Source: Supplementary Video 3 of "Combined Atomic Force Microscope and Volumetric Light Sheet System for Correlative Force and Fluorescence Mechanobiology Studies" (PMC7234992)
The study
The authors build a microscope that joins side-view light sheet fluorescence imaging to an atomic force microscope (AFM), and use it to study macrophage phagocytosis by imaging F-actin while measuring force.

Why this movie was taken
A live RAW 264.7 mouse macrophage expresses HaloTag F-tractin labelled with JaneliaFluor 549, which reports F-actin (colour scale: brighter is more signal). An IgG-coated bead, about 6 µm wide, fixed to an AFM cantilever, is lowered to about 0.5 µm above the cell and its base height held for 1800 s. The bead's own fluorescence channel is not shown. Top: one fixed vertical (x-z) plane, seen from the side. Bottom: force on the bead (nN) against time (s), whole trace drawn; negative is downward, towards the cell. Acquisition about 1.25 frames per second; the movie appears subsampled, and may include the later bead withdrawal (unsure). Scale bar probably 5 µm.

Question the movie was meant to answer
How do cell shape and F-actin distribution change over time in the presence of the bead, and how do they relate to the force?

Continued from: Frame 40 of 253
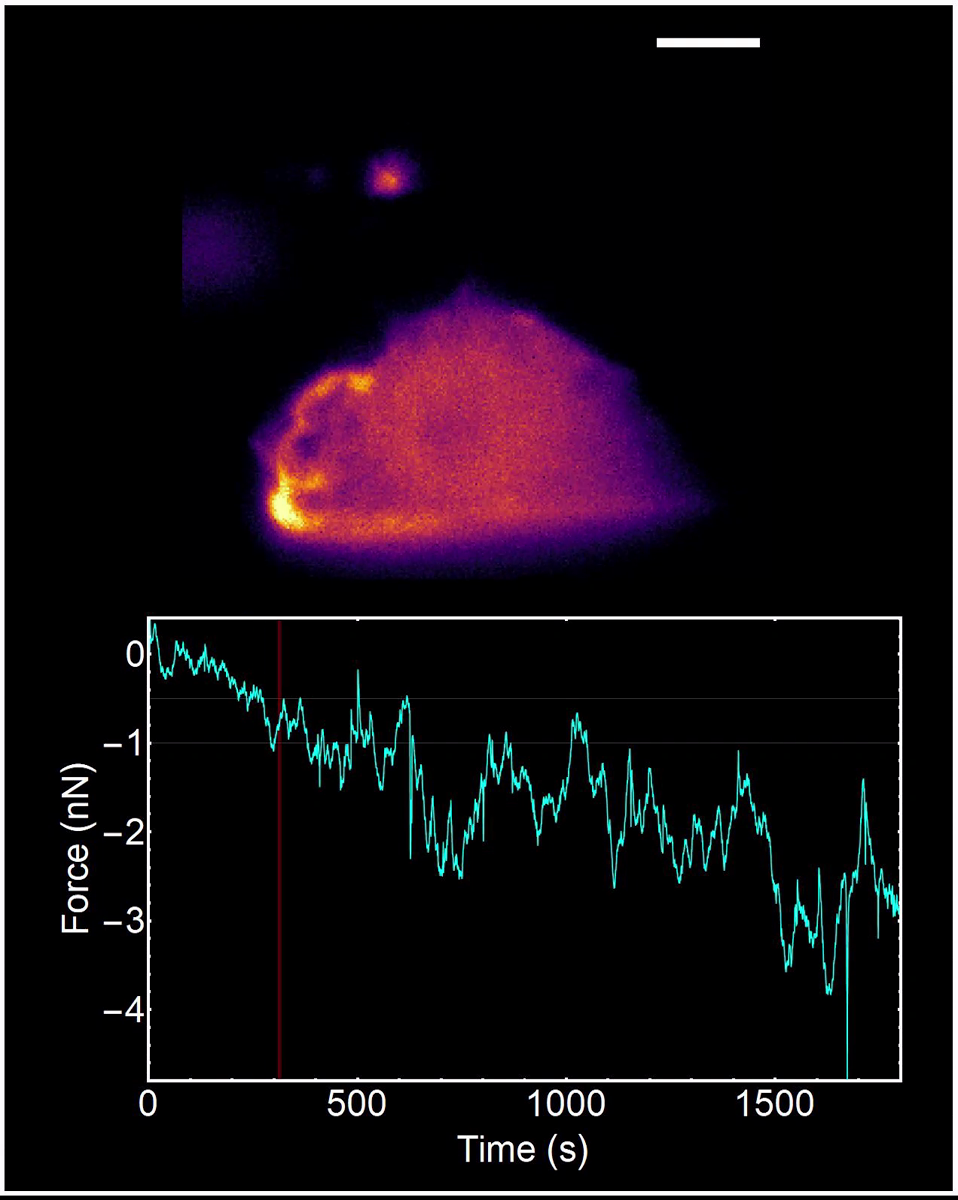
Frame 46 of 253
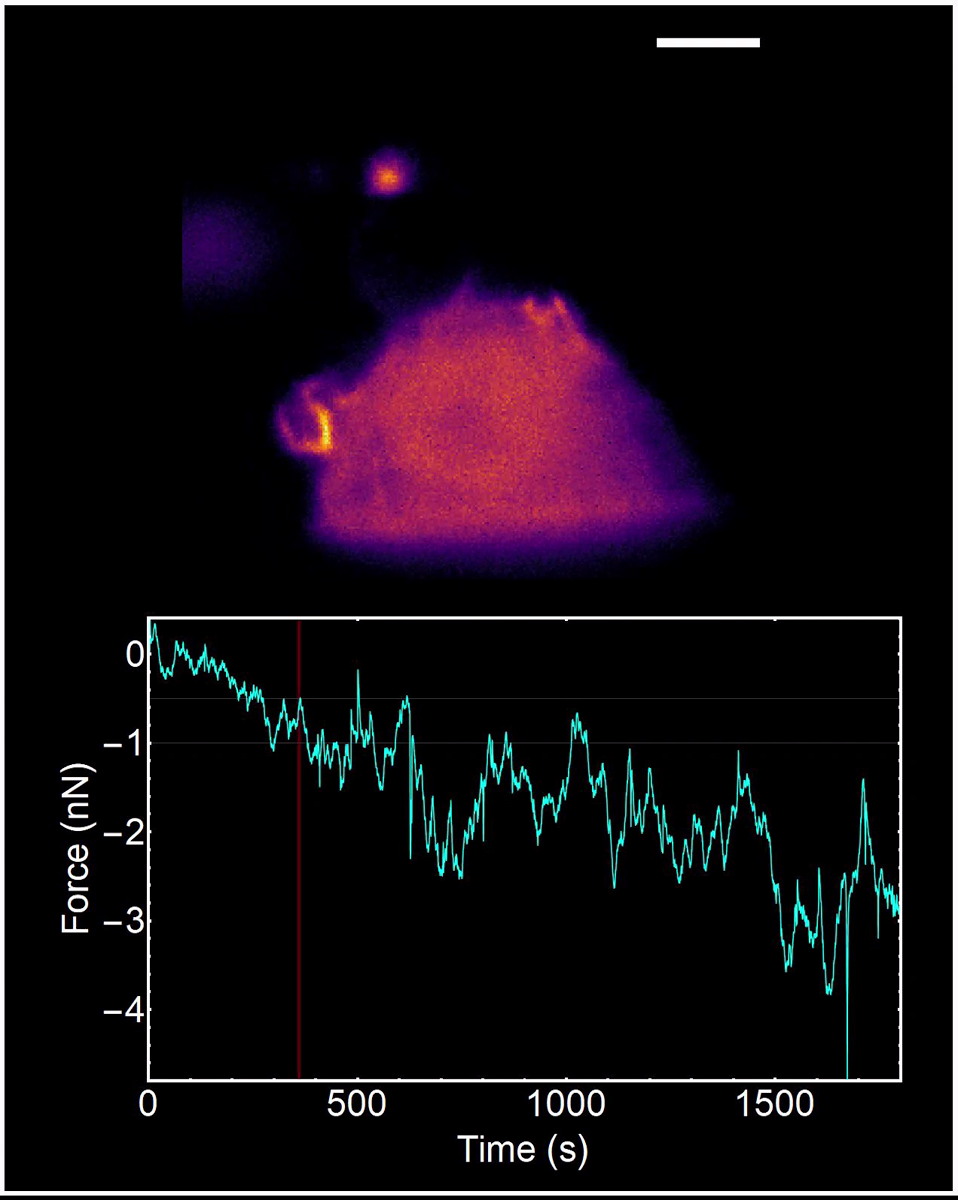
The macrophage dismantles its basal actin and turns the flank rim into a hollow, macropinocytic-like cup, while a possible first cup arm appears beside the bead. Over about 45 s, saturated F-tractin climbs from the base and fades, and the margin draws in roughly 2 µm. A thin flank veil then curls around a dark lumen, its F-actin brightening most on the cell-facing side. This favours a folding ruffle over the earlier bleb idea, though sealing is not shown.

Beyond the apex, a new F-tractin focus grows and forks, probably into another small ruffle. More tellingly, a very faint arc rises 4–5 µm above the flank-side shoulder late in the interval. Its curvature suits a 6 µm bead resting between that shoulder and the apical peak, so it may be thin membrane spreading over the IgG; reflected or bead-derived light remains possible.

Force fluctuates and eases from about −0.8 to −0.5 nN, so this possible wrapping does not yet bring stronger pulling.

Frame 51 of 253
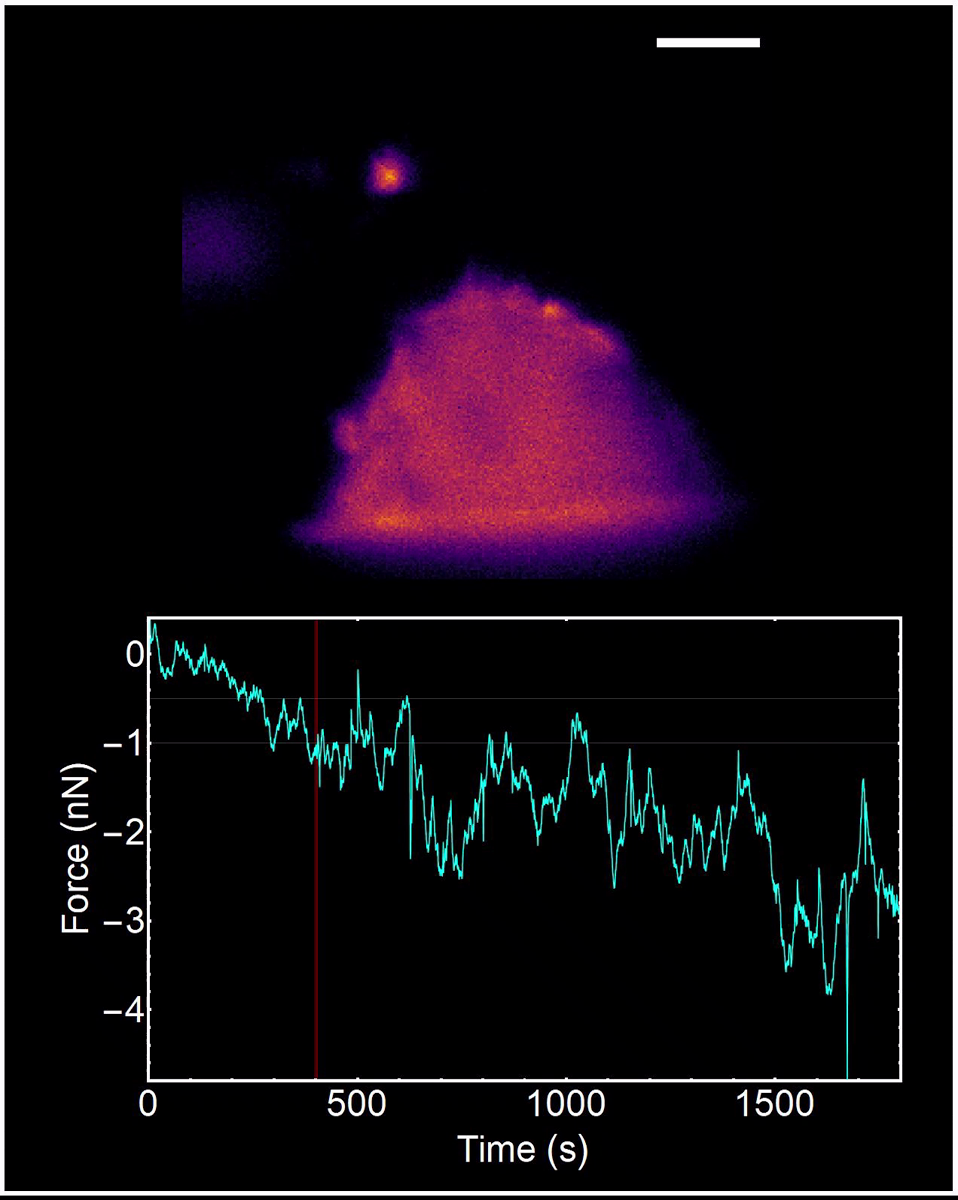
The macrophage collapses its flank cup and dismantles the actin there, while its load on the bead roughly doubles. Over about 40 s the F-tractin-rich walls close on the lumen, condense into a saturated knot, draw toward the cell body, then fade abruptly to a small bump. A closing macropinosome that sheds its actin coat would do this, but so would a failed ruffle folding back. I see no clear vesicle inside, so uptake is unproven.

Both basal margins then extend by roughly 1 µm and the basal F-tractin band strengthens, consistent with renewed spreading. The forked apical ruffle shrinks to a focus as the apex rises slightly and the bead-side shoulder becomes steeper.

Force falls from about −0.5 to −1.1 nN, mostly early, as the faint arc above the shoulder fades. This weakens my reading of the arc as a stable cup arm, unless it retracted or left the plane. The shoulder still lies beneath the presumed bead, so the pull may act through a contact there that has little dense F-actin, helped by cortical tension; contacts outside this plane and drift remain possible.

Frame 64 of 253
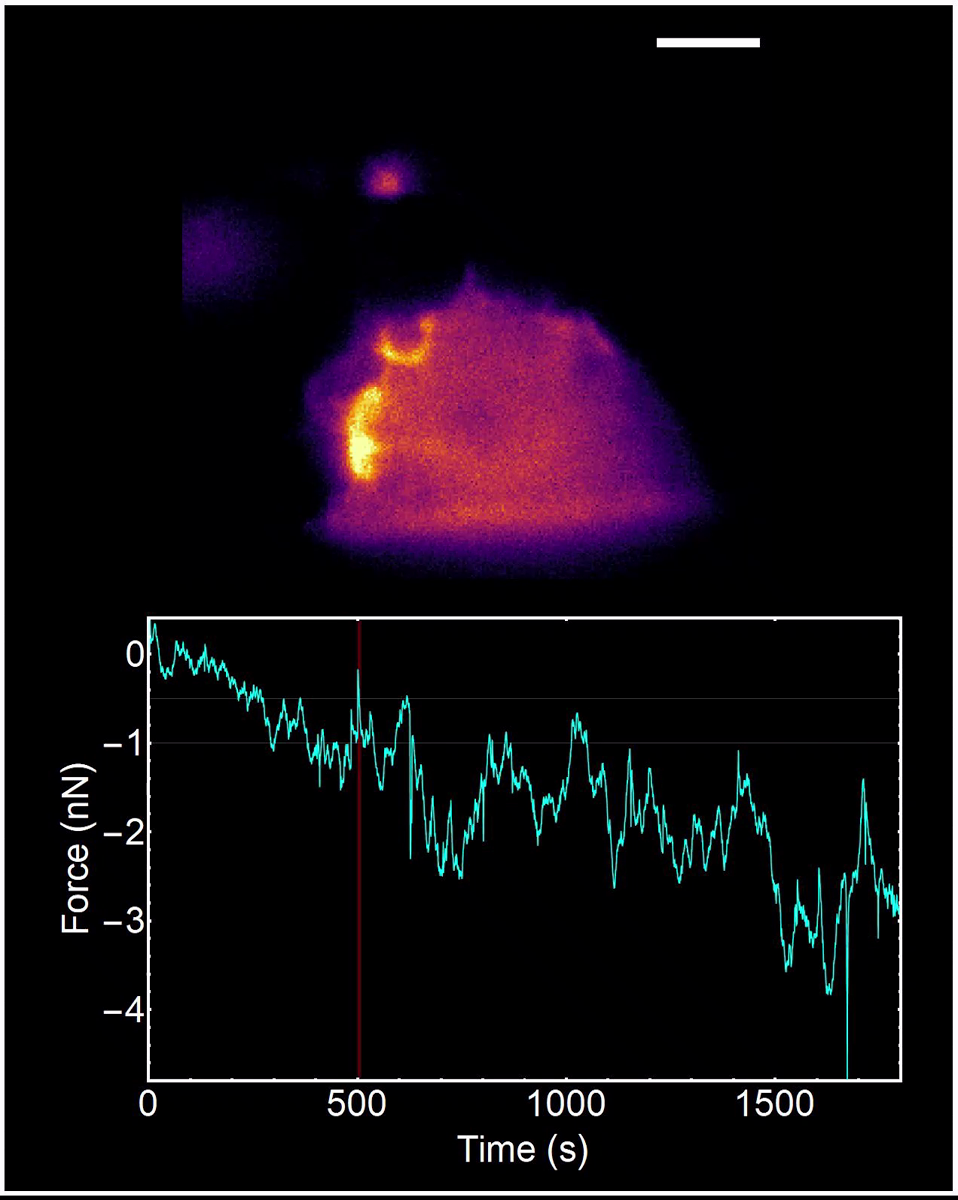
The macrophage repeats its base-to-flank actin cycle, this time forming two cup-like structures on the bead side. Over the first 50 s or so, basal F-tractin brightens and a thin apical spike grows and begins to shorten, while the flank stays nearly smooth. The basal patch then fades as a ruffle juts from mid-flank, curls upward around a dark space, and is replaced by a saturated F-actin band inside a dim bulge. This again fits a ruffle folding back macropinocytically, with dense actin on the cell-facing side, but closure is not resolved.

A separate focus on the upper flank bends into an upward-opening U about 2.5 µm wide. It lies near the presumed bead, but curves too tightly to follow its 6 µm surface, so a small macropinocytic cup is likelier than a full phagocytic one.

Force deepens to about −1.5 nN, then eases sharply to a brief peak near −0.2 as the flank actin becomes strongest. Polymerisation may be pushing up on the bead, or contacts may be slipping; more F-actin here clearly does not mean more pull.

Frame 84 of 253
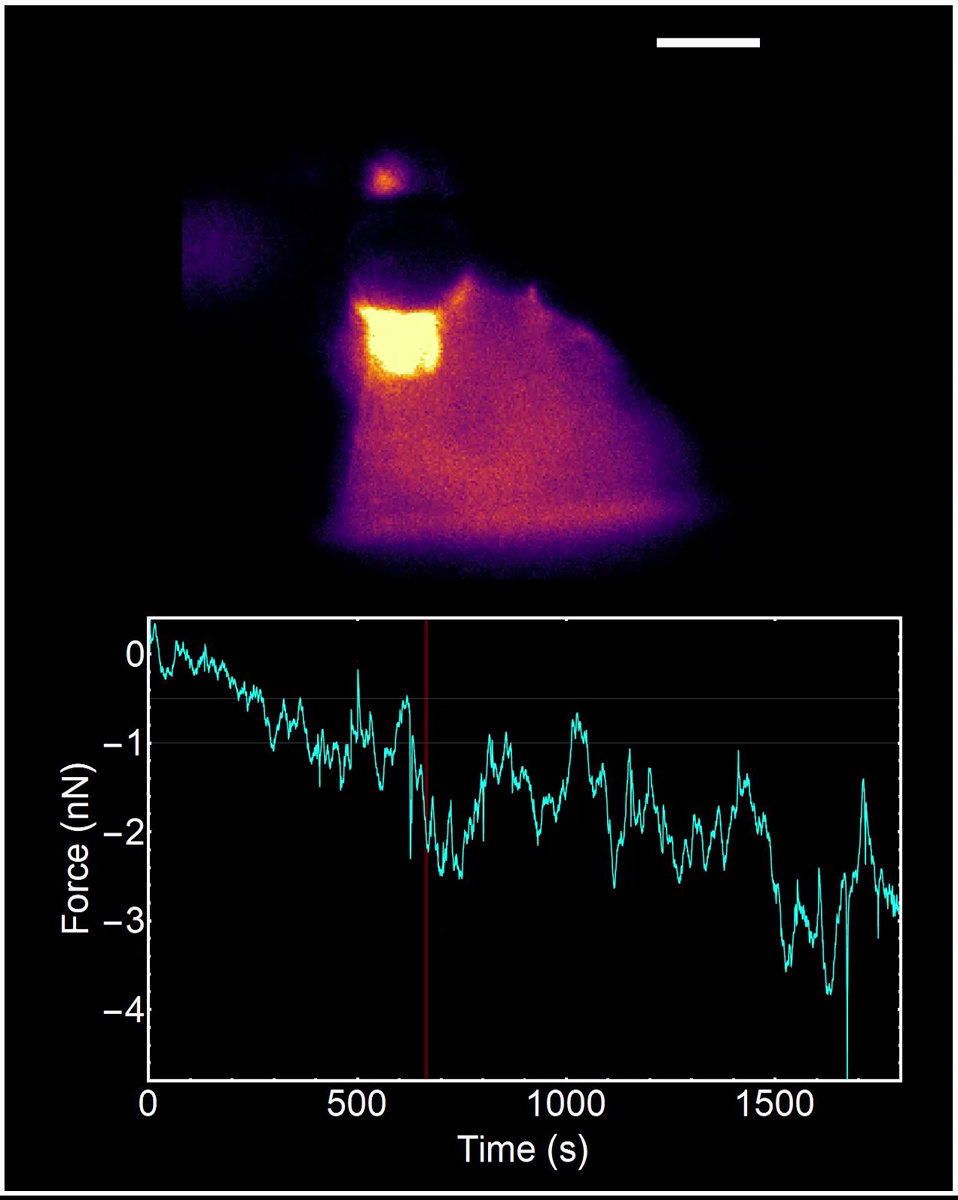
The macrophage now appears to engage the bead, concentrating F-actin at the likely contact. Over the first 65 s or so the flank bulge collapses and the basal margin briefly extends, while the arms of the small U meet above a dark pocket about 1 µm wide and flatten into an F-tractin-rich shelf. Ruffle-type assembly has not stopped: about 590–600 s, dense foci flare in the flank, the last and largest just above the base, and are gone by 612 s. The shelf spreads to the apical peak by about 610 s. Near 625 s F-actin rings the pocket beneath it, and within 10 s more the ring fills in to leave a saturated block about 3.5 µm wide and 3 µm deep, which persists as flank actin fades and the base draws in. The U may thus have sealed a macropinosome that then flashed with actin, or folded membrane at the contact; either way Fcγ receptor-driven Arp2/3 assembly probably builds the block.

A faint rounded outline above the block fits a 6 µm bead, reviving the cup idea, although bead-scattered light could produce it.

Load eases to about −0.5 nN as the shelf spreads, then turns downward just as the block forms, with a seconds-long dip to −2.3, a rebound and a slower deepening to about −2.2. Assembly may first push the bead, with actomyosin then pulling it inward; here actin at the contact, not flank actin, goes with the pull.

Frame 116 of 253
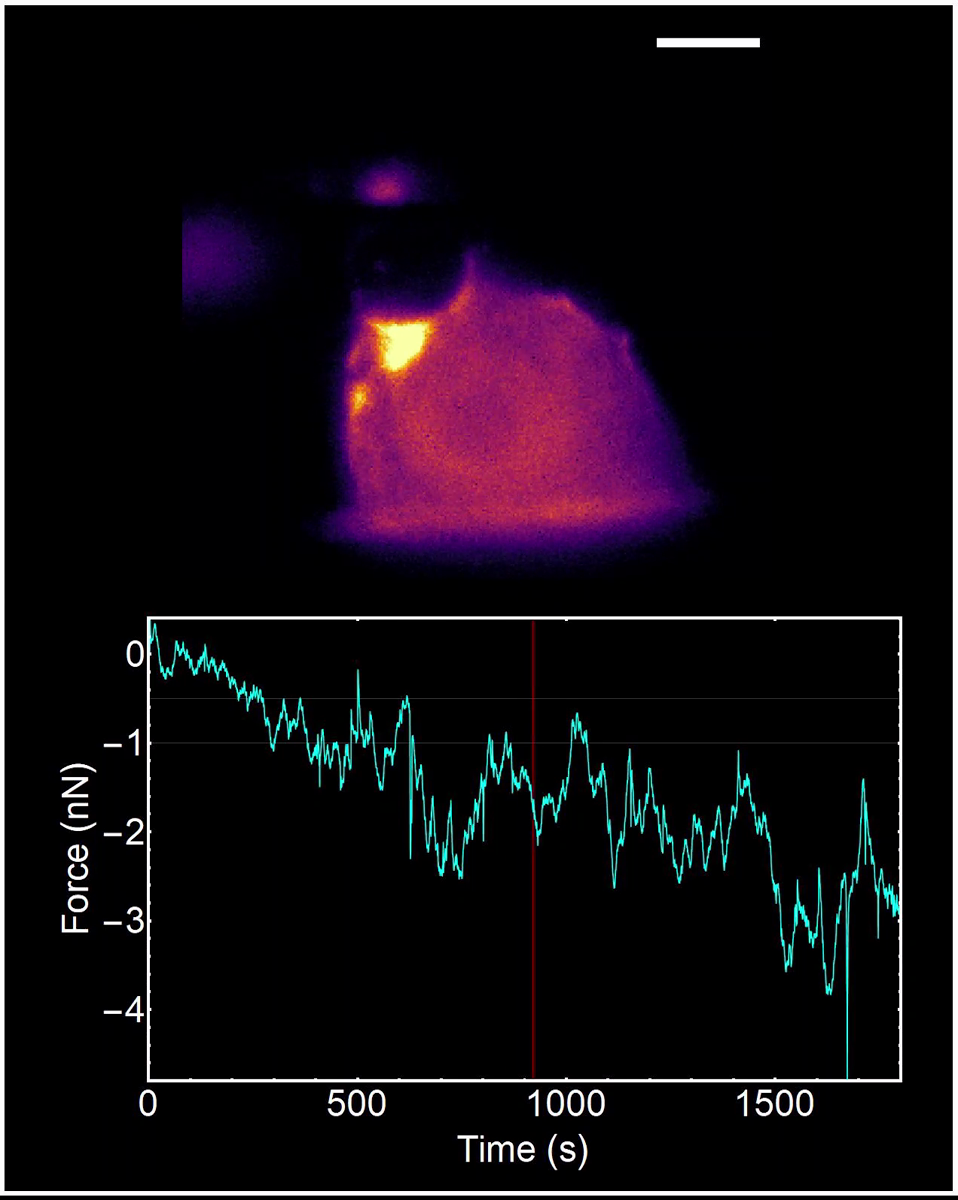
The macrophage keeps its F-actin anchored at the presumed bead contact for more than four minutes, while building a more convincing cup margin beside it. The persistent F-tractin block narrows into a wedge. Its upper face sinks by about 0.5 µm, and the signal marking the cantilever sinks by nearly as much, so the bead itself has probably moved into the cell, drawn inward by traction or carried by slow drift, rather than actin merely disassembling beneath it. From about 830 s, the apical-side wall stands about 1 µm taller; it later blunts and re-extends. Its concave face and the dark round space above the block fit a bead seated in a shallow, incomplete cup.

Flank F-actin returns, saturates beside the block near 790 s, then thins to a focus, while brief ruffles and thin spikes arise and collapse beyond the apex. Engagement therefore does not stop ruffling.

Load reaches about −2.5 nN, eases to about −0.9, then returns toward −1.9 even as the block shrinks. Myosin activity, contact slippage or pushing actin could vary force without a matching change in F-actin amount. A dim round interior zone with a brighter surround is probably the nucleus.

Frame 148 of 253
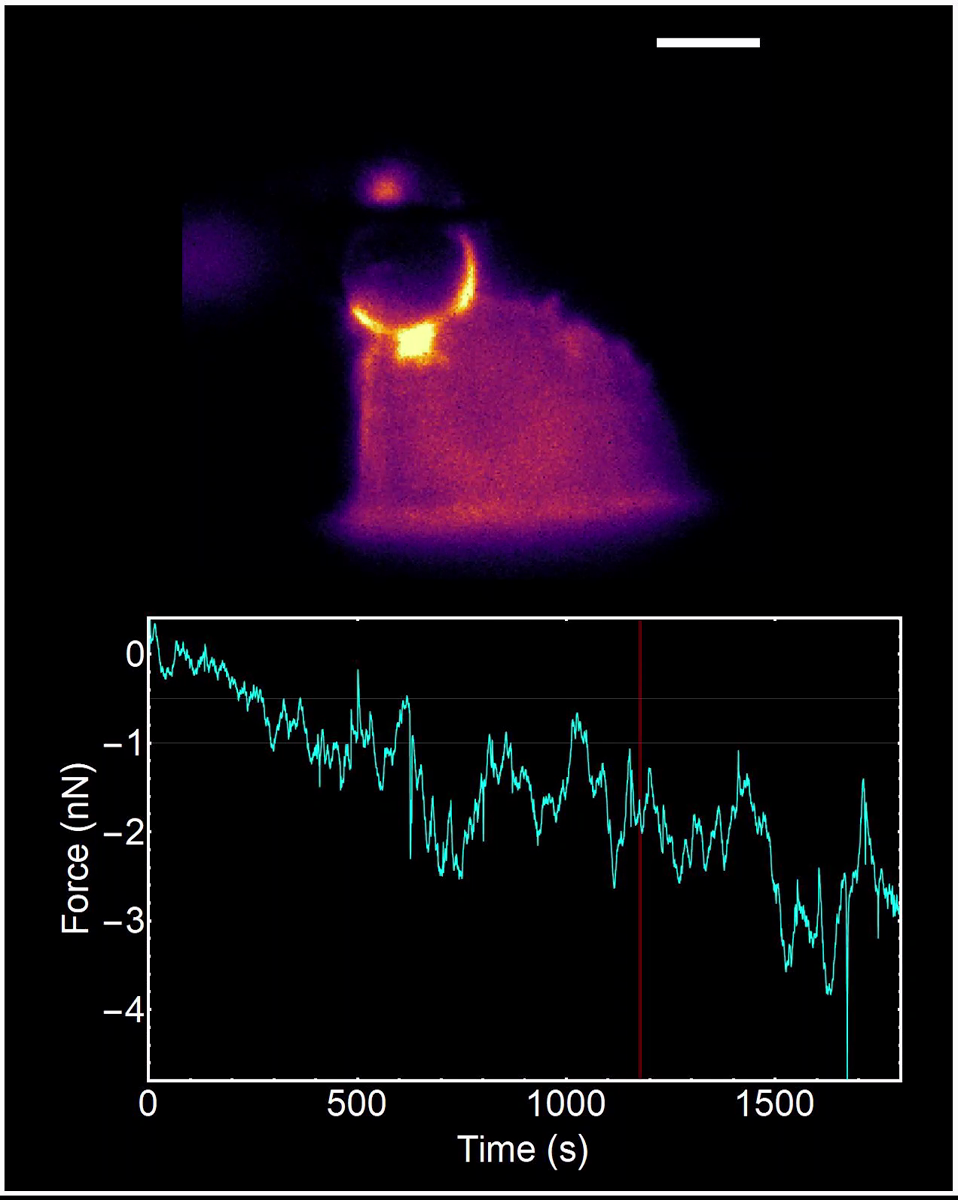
The macrophage now extends a phagocytic cup, its F-actin wrapping up both sides of the bead. For about 200 s it keeps the dense basal block while flank F-actin flares, bulges and fades, and the far basal margin spreads by roughly 1 µm near 1030 s before withdrawing. A thin, curved F-tractin arm then appears on the flank side by about 1140 s. Within the next 40 s the apical-side arm climbs about 2.5 µm, nearly to the cantilever, fastest at roughly 1 µm in 8 s, while the flank arm stays short. The arms trace a circle about 6 µm across, which confirms the bead's position and the earlier cup margin. This speed suits Arp2/3-driven protrusion zippering along Fcγ receptor–IgG bonds, though an arm entering the plane could exaggerate it.

Load eases to about −0.7 nN near 1030 s, deepens to −2.6 by 1115 s, then rebounds to −1.1 and returns to about −1.8 around the fast extension. Pulling therefore precedes visible wrapping, and the climbing arms do not produce the deepest load. The block shrinks and flank F-actin dims, so actin may be redirected into the cup.

